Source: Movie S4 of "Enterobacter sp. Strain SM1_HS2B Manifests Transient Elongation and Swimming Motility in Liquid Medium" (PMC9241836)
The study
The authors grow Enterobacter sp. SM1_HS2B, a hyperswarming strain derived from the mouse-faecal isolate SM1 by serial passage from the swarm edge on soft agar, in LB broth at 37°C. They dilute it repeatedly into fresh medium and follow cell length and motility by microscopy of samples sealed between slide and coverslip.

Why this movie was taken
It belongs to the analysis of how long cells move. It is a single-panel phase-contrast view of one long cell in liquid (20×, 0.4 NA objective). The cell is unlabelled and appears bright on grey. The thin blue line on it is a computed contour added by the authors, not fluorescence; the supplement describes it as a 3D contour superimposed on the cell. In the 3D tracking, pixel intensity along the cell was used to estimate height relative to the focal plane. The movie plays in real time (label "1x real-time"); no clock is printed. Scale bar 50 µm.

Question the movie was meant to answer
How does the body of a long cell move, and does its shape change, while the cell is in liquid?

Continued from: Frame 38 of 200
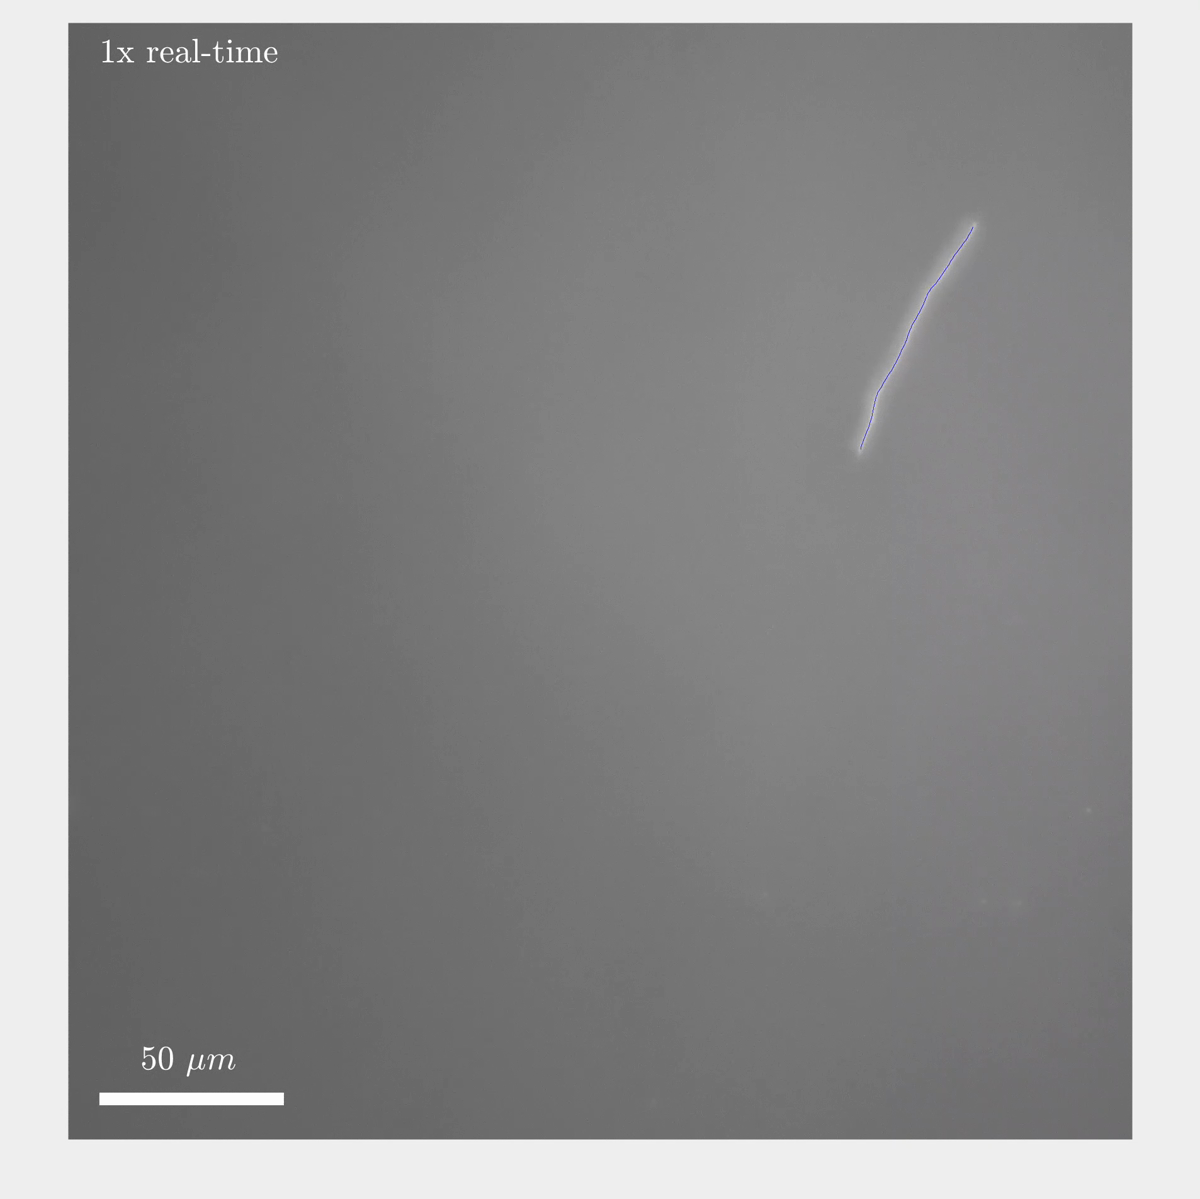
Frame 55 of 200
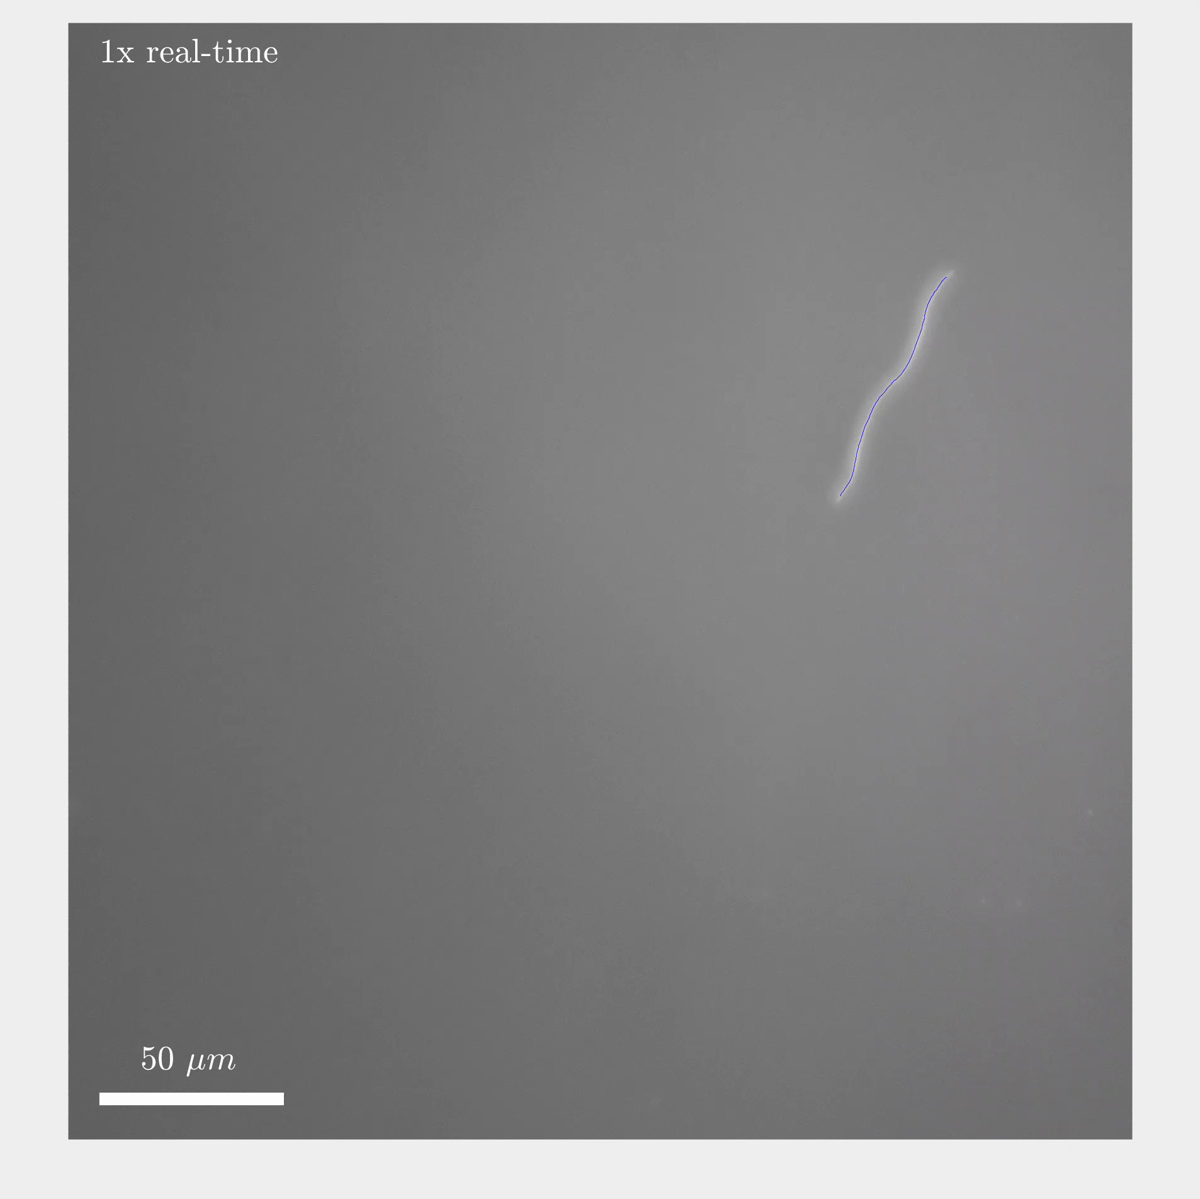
The filament keeps swimming steadily, and its roll now looks regular enough to time. Three phases of the cycle, the nearly straight body with gentle bends, the strong S and its approximate mirror image, each return seven to eight frames later with much the same curvature. A fixed helical wall turned at nearly constant rate would do this, whereas independent flexing along the body should not repeat so closely.

The phase-contrast halo adds depth to this picture. Along the body it broadens and tightens once per turn, about a quarter turn out of step with the sideways bends, as expected if each stretch swings out of the focal plane when it is not displaced to the side. Bending confined to the focal plane would not do that. A wave that bends the body in three dimensions remains possible.

Matched phases lie about 6–7 µm apart along the axis, so the cell gains under a fifth of its bend spacing per turn, assuming no hidden extra turns.

Over the interval it advances about 15 µm, with no reversal or tumble and almost unchanged heading and length. Its motors are therefore delivering near-constant net torque and thrust. With many flagella along the body, a few switching to clockwise would probably be averaged out.

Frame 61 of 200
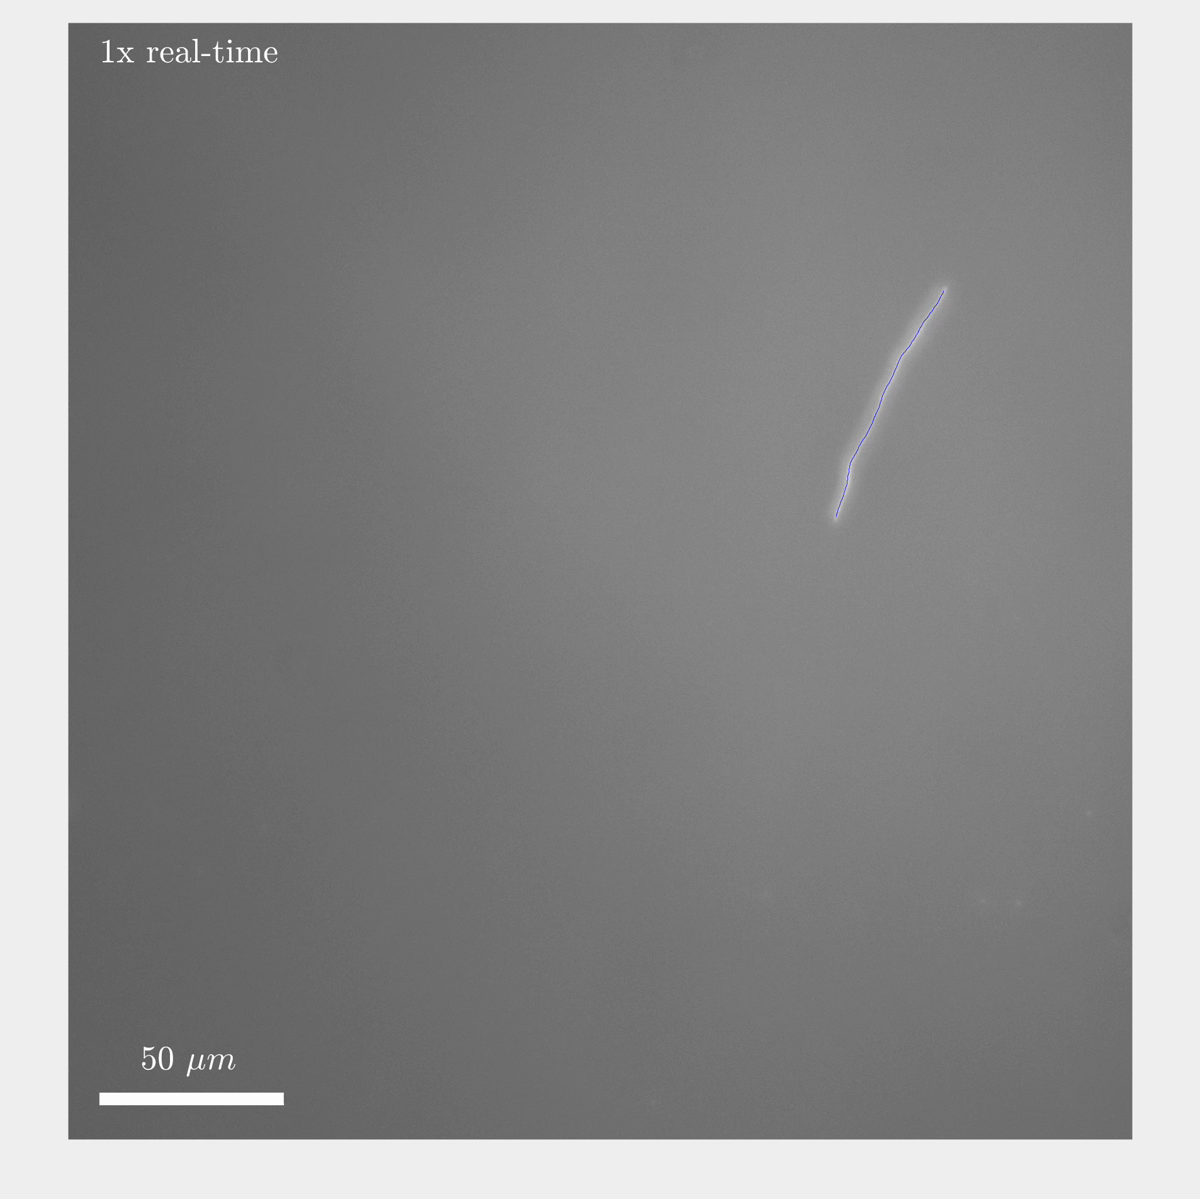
The filament rolls through roughly three-quarters of a turn, and the way its bends vanish says something about the shape of its wall. Its S fades until the body is almost straight with a small bend near the leading end, reappears as a strong approximate mirror image, then flattens again with the leading-end bend reversed. Opposite phases lie about four frames apart, which fits a turn of just under eight frames.

A regular helix would keep its projected amplitude as it rolled and only shift its bends, so the near-straight phases suggest a flattened, irregular helix whose main curvature turns into depth. "Fixed helical wall" was therefore too simple. One bend still shifts from near the leading end back toward the middle, so some twist remains, but any screw-like thrust from the body is probably small. Active bending that simply reverses in the focal plane each half cycle fits poorly, because the halo still varies along the body as the curvature turns out of plane.

The cell gains about 4–5 µm with the same end leading, so flagellar thrust stays steady.

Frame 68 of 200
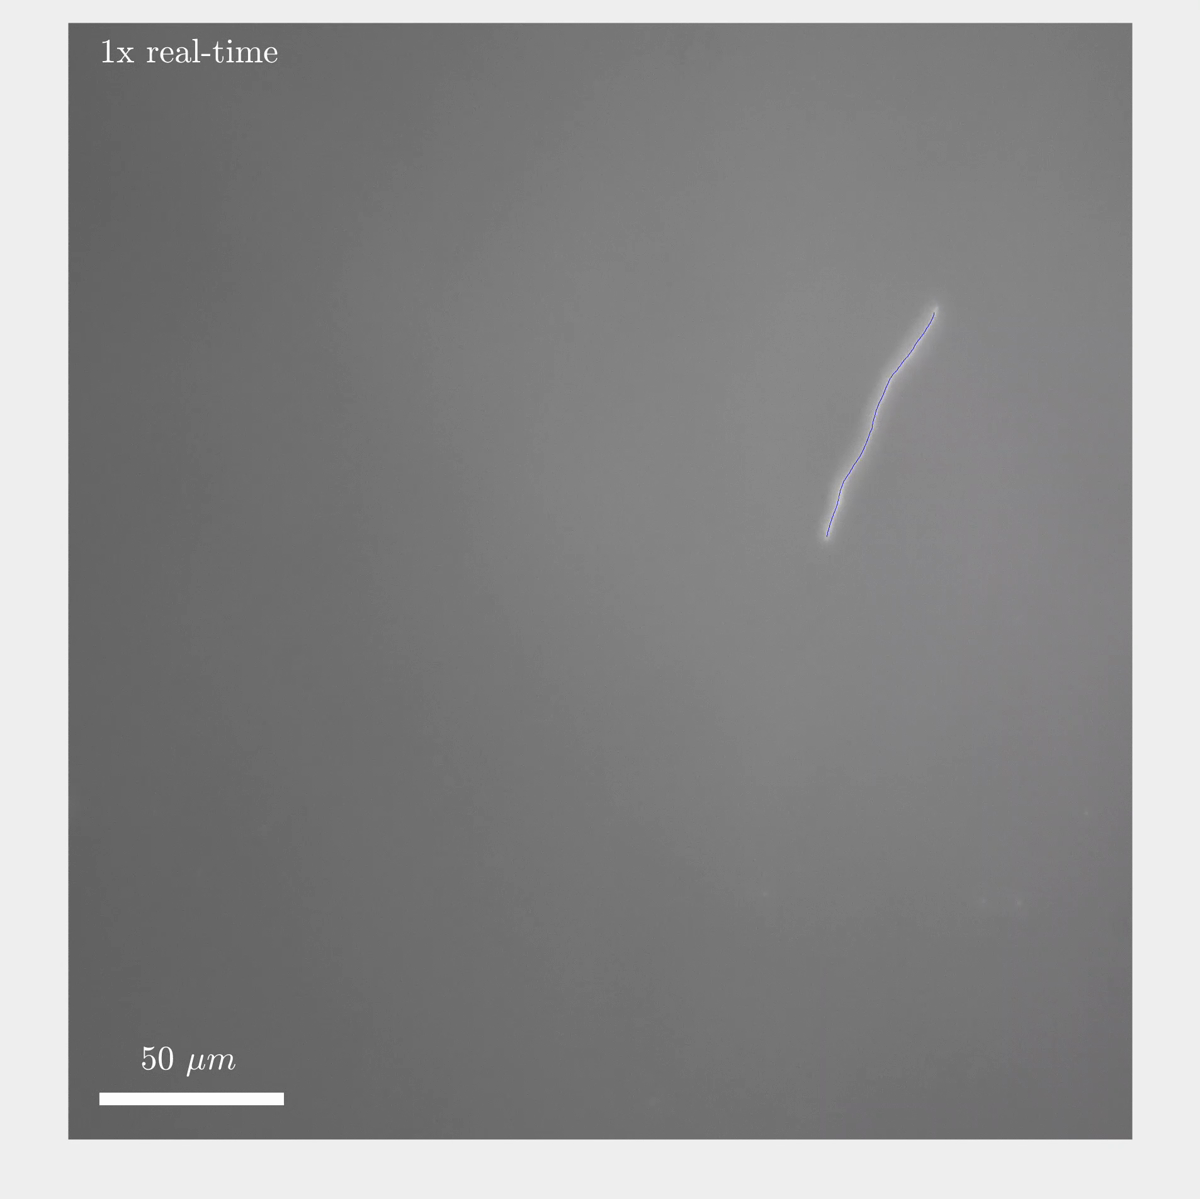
The filament rolls through nearly one more turn under steady flagellar thrust, and the order of its shapes shows that its wall is curved in more than one plane. It begins as a shallow arc, becomes a strong S, then an arc bowed the opposite way, then roughly the mirror-image S, and is fading back toward its starting form after seven frames, as an eight-frame turn predicts. Because the phases I called nearly straight are really shallow arcs with reversed bow, I overstated how flattened the helix is.

Both ends swing about 3–4 µm to one side during the first half and return during the second, while the cell gains about 6 µm at an even axial pace. Tips carried around the roll axis by a curved, stiff body would move this way, so the sideways motion is mostly wobble. A body wave that bends in three dimensions could look the same without depth data, and the handedness remains open.

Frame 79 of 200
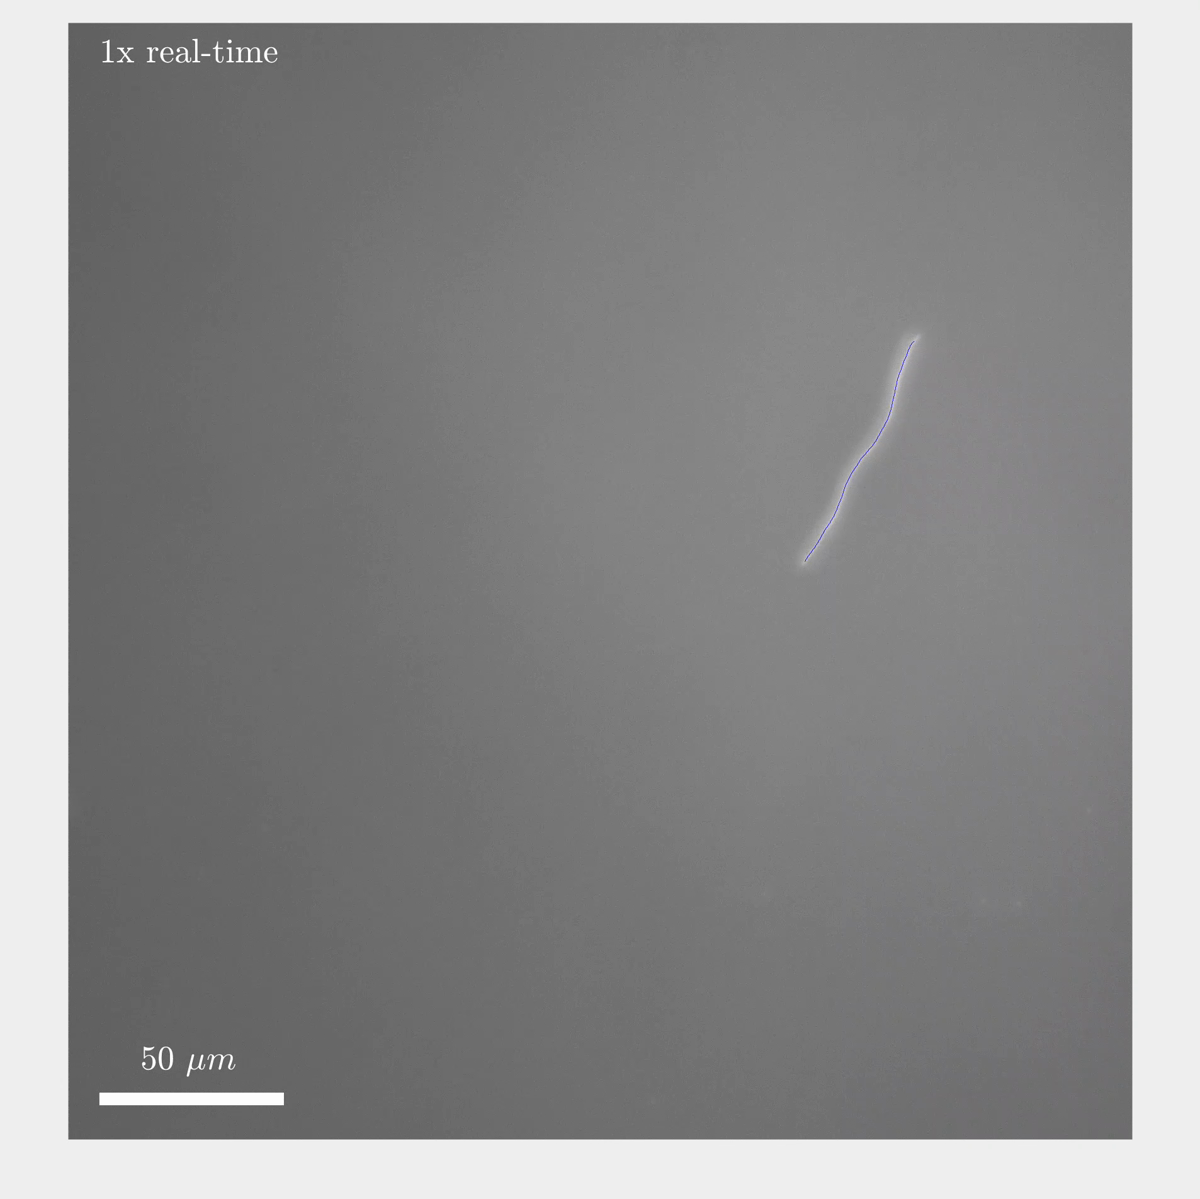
The filament keeps rolling and swimming through nearly one and a half turns, and its flagella have now carried it roughly one body length since the start. The strong S at frame 70 gives way to a nearly straight body, a bend near the leading end, the approximate mirror-image S at frame 75, and then an arc bowed the other way. By the last frame, the body has a shape just past that of frame 70, which a turn of about seven and a half frames predicts. The same sequence after about nine turns argues further for a stiff, lastingly curved wall over irregular flexing.

Both ends advance about 9 µm, almost purely along the axis, so the gain per turn remains near 6 µm. Heading changes by less than about 1°. Length probably helps here: thermal reorientation falls roughly with the cube of body length, and drag resists turning by any uneven flagellar push. This steadiness does not show that no motor switches to clockwise, only that any switching is too limited to stall or turn the whole cell.

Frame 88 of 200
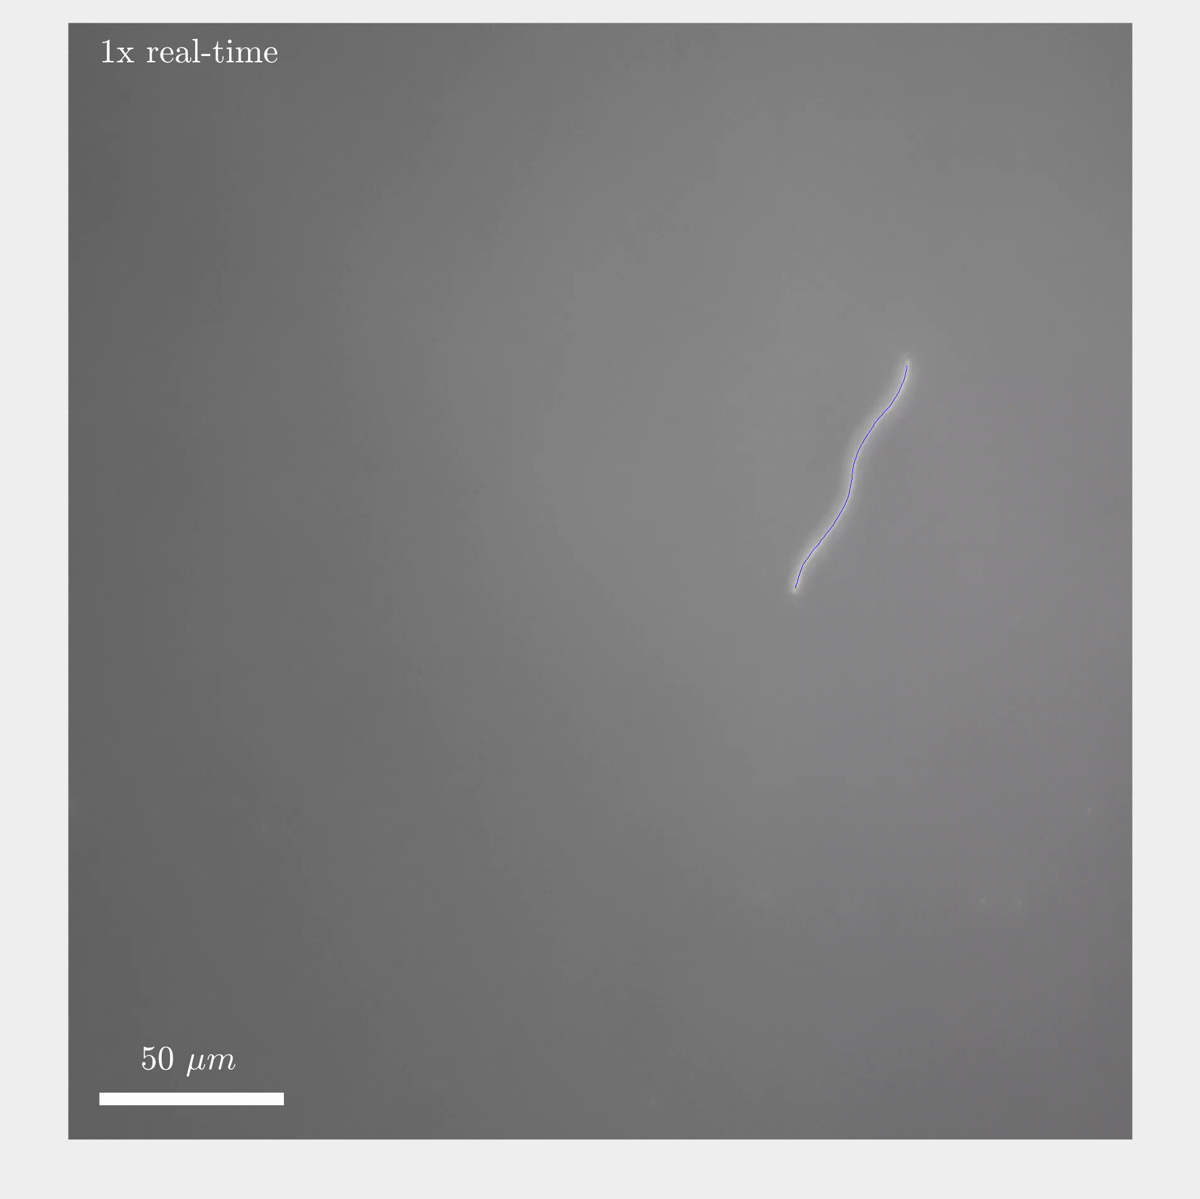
The filament rolls through about one and a third turns while its flagella keep pushing it forward, and a turn now takes just under seven frames. The strong S at frame 81 becomes nearly straight at 83, the approximate mirror image at 85, a shallow arc at 87 and much the same S at 88. About 5–6 µm is gained per turn here. The turn took about eight frames at the start and about seven and a half in the preceding stretch, so this looks like a gradual quickening of the roll and not one mistimed turn, although sparse sampling still limits the absolute rate.

Both ends swing about 3 µm to one side by the nearly straight phase and return as the arc forms. That link between wobble and shape fits a stiff curved body turning as a unit, though a bending wave could mimic it.

Net advance is about 7 µm at nearly the earlier pace. In filamentous *E. coli*, flagella are added along with length, so thrust can keep up with drag; the same probably holds here.

